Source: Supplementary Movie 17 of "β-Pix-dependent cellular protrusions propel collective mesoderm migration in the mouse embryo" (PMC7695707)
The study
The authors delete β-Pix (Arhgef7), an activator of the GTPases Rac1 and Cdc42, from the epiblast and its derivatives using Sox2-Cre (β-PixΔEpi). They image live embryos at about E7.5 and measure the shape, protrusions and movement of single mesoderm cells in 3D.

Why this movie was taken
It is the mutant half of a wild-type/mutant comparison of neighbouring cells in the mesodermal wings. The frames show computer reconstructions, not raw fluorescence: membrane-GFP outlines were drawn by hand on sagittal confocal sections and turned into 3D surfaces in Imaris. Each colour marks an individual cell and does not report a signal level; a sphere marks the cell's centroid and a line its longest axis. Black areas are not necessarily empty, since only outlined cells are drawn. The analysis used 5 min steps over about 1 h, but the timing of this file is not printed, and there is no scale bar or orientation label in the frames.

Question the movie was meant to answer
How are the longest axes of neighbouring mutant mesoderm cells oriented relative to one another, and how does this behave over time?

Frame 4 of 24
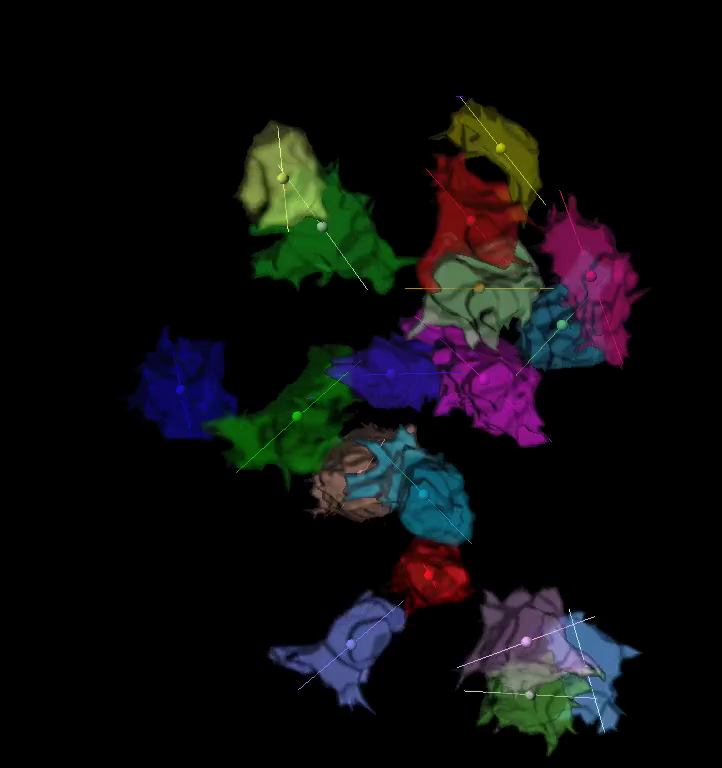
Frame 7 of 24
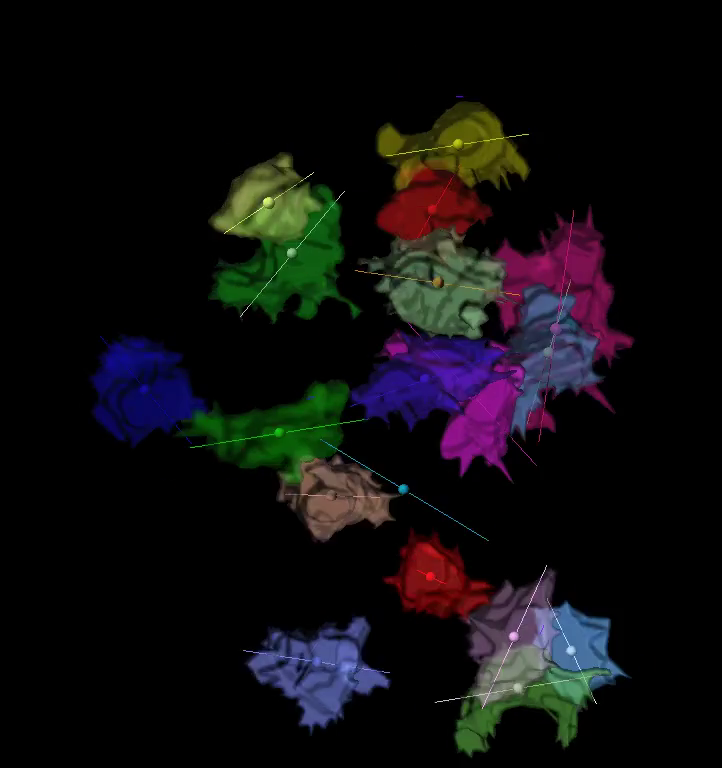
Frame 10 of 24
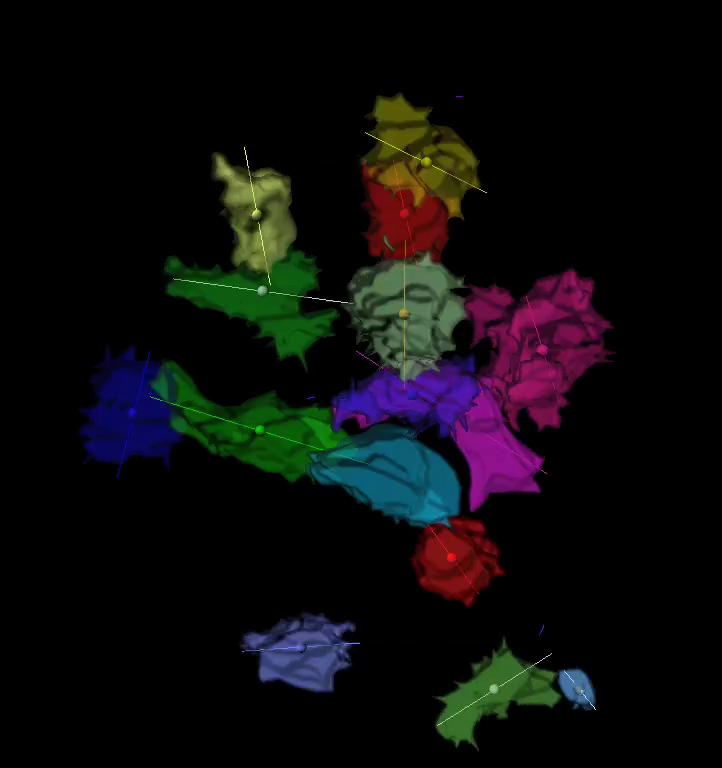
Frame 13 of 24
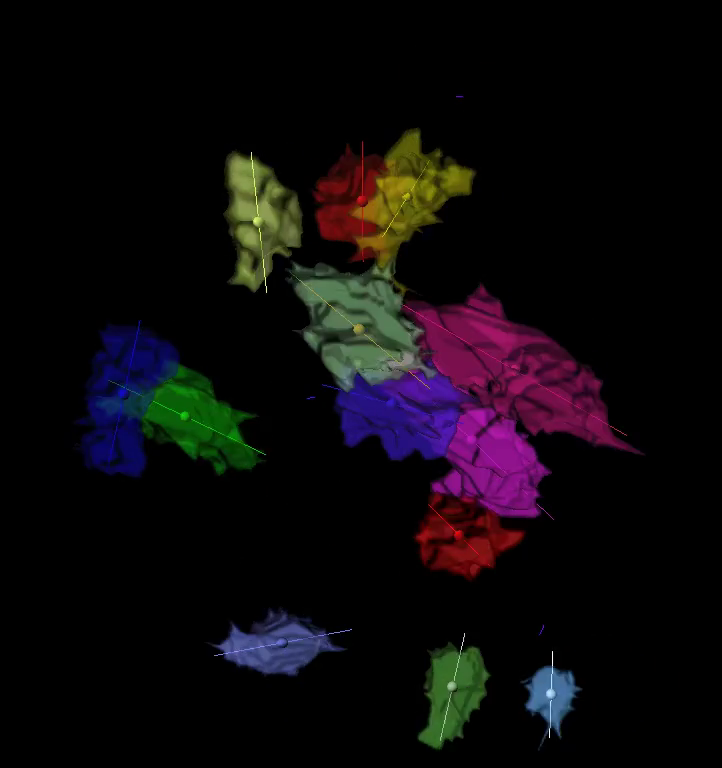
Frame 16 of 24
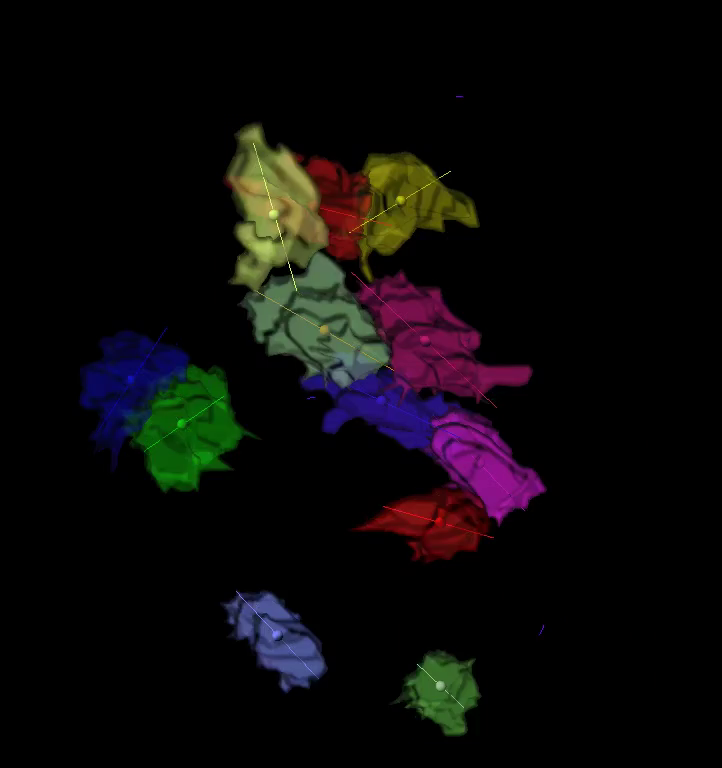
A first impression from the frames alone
Cells that do not touch seem to move, stall and restart in step. The outer cell of the left-hand pair shifts in the direction of cluster advance until about frame 11 or 12, stays almost still until frame 19, then moves again. The inner lowest cell touches no drawn neighbour, yet it slows over about frames 13 to 19 and speeds up afterwards. The smooth upper cell drifts the same way over frames 3 to 10, drifts back until about frame 18, then turns forward again. A shared three-phase rhythm in separated cells suggests a tissue-scale displacement, such as a pulse of embryo growth, cavity pressure or endoderm flow, or else sample motion. The central cell keeps advancing through the stall, so its own movement adds to the shared part. The notes mention drift only late and do not report the shared stall. Timing is read by eye from centroids.

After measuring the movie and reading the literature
Shared cell pause partly reflects whole-embryo movement
Four of ten tracked mutant mesoderm cells, all on one side of the field, move, slow and restart together while the other six do not, and part of this rhythm matches a shift of the surrounding tissue in a companion movie that is probably, but not provably, the same recording.

Two limits come first. The stall falls in frames 12-19, and fluorescence known to be from this embryo (Movies 15, 19) ends about frame 12. The longer Movie 9 is probably the same recording, but image registration did not prove it. No independent embryo could be tested.

The claim is that mesoderm cells that do not touch advance, stall and restart together. In ten long tracks, four cells do: the outer left cell (-8.3, +1.8, -9.8 px per frame over frames 3-12, 12-19, 19-24), its green partner, the smooth upper cell (-3.5, +4.3, -5.8) and the inner lowest cell, which slows without stopping (-8.2, -3.2, -12.9). The three named cells agree better than chance allows for the best triple of ten (p=0.008), though their unsmoothed correlation is modest (0.22-0.67). Six of ten do not pause; several speed up. The ten-cell average has no stall, and an injected one would have been seen. Only the inner lowest cell is truly isolated in projection; the left cell touches its partner in 23 of 24 frames.

Movie 9's tissue background moves step for step with Movie 15's at zero lag (r=0.91 in x). Its epiblast and mesoderm flow slows during the same steps and then quickens, and the mean cell motion follows the epiblast flow at r=0.71, beyond all 22 circular shifts. The three named cells are the ones that follow the mesoderm flow most closely (3 of 10 above r=0.5). Subtracting it shrinks the stall in 3 of 3, by about 40% to nearly all, depending on an unknown scale.

Several results go against this. Endoderm alone follows the cells weakly (r=0.37, p=0.14). Vertical steps do not match. At the lowest assumed scale half or more of the stall stays. After median subtraction the four cells still keep +3.4 to +6.0 px per step. In the first hour the left cell's advance was not drift. A local difference may therefore be real: the left-right gap falls from 230 to 143 px between frames 12 and 20, which no translation can make, though tilt could.

What is seen: shared timing in four cells, and a similar rhythm in companion background. What is untested: the cause of the field motion, whether growth, pressure or sample drift.

The source paper shows patches of different speed (Fig 2b) and states that moving embryos were excluded; it does not plot speed against time in what I opened. Stop-and-tumble migration is known (PMC6450669). I judge field motion the likelier main source of the synchrony (about 60%), so interest is low beyond a caution about unregistered tracks.

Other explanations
(a) Left cells stall while right cells catch up, then all advance: about 35%, as an addition to or instead of field motion. For: stall change follows position (Spearman -0.83, p=0.003), 4 left and 6 other cells separate completely (p=0.0095), gap falls from 230 px (frame 12) to 143 px (frame 20), which translation cannot cause. Against: one embryo, grouping chosen after seeing data; tilt or depth rotation could mimic it.
(b) Tissue pulse (growth, cavity pressure, endoderm flow): about 20%, overlapping with the main reading because it too moves the field. For: epiblast, mesoderm and endoderm windows co-vary, r=0.43-0.91. Against: endoderm alone tracks the cells weakly.
(c) Chance agreement of slow wandering tracks: about 10%. For: unsmoothed r is only 0.22-0.67. Against: best-triple p=0.008.
(d) Outline noise: under 5%; several px jitter cannot make 40-80 px excursions.
(e) Camera or view change: excluded by fixed specks.

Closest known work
Nearest: PMC6450669 (opened, passages). Same: mouse mesoderm migration is irregular in space and time, cells often stop and tumble, nearby cells tend to follow parallel paths; embryos were drift-corrected and de-rotated before tracking. Differs: no shared timing among separated cells.
PMC7695707 (opened): patches of mutant cells with different velocities. Same: spatially grouped speeds. Differs: no timing.
PMC3704669 (opened): the words searched returned only references, so nothing could be compared.
PMC12578438 (abstract only): chick mesoderm meshwork, no shared pause in the abstract.
Left as new, if real after registration: a timed slow-down of 4 left-hand cells while others close the gap.

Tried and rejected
Colour-mask tracking was replaced by spheres except for the central and crimson cells, whose spheres were lost; violet and magenta tracks are less certain. Wild-type Movie 16 mean pairwise step correlation 0.06 in x and 0.08 in y, from tracks that included false peaks, so weak. The mutant values were similarly low: -0.03 (frames 3-13) and 0.20 (12-24) in x, unsmoothed. A linear velocity field fits the stall phase (R2 0.54) but not the others (0.04). Registration of Movie 9 to Movie 15 inconclusive. My first reading of a check, that landmarks argue against drift, covers only frames 1-12 and was narrowed after checks.

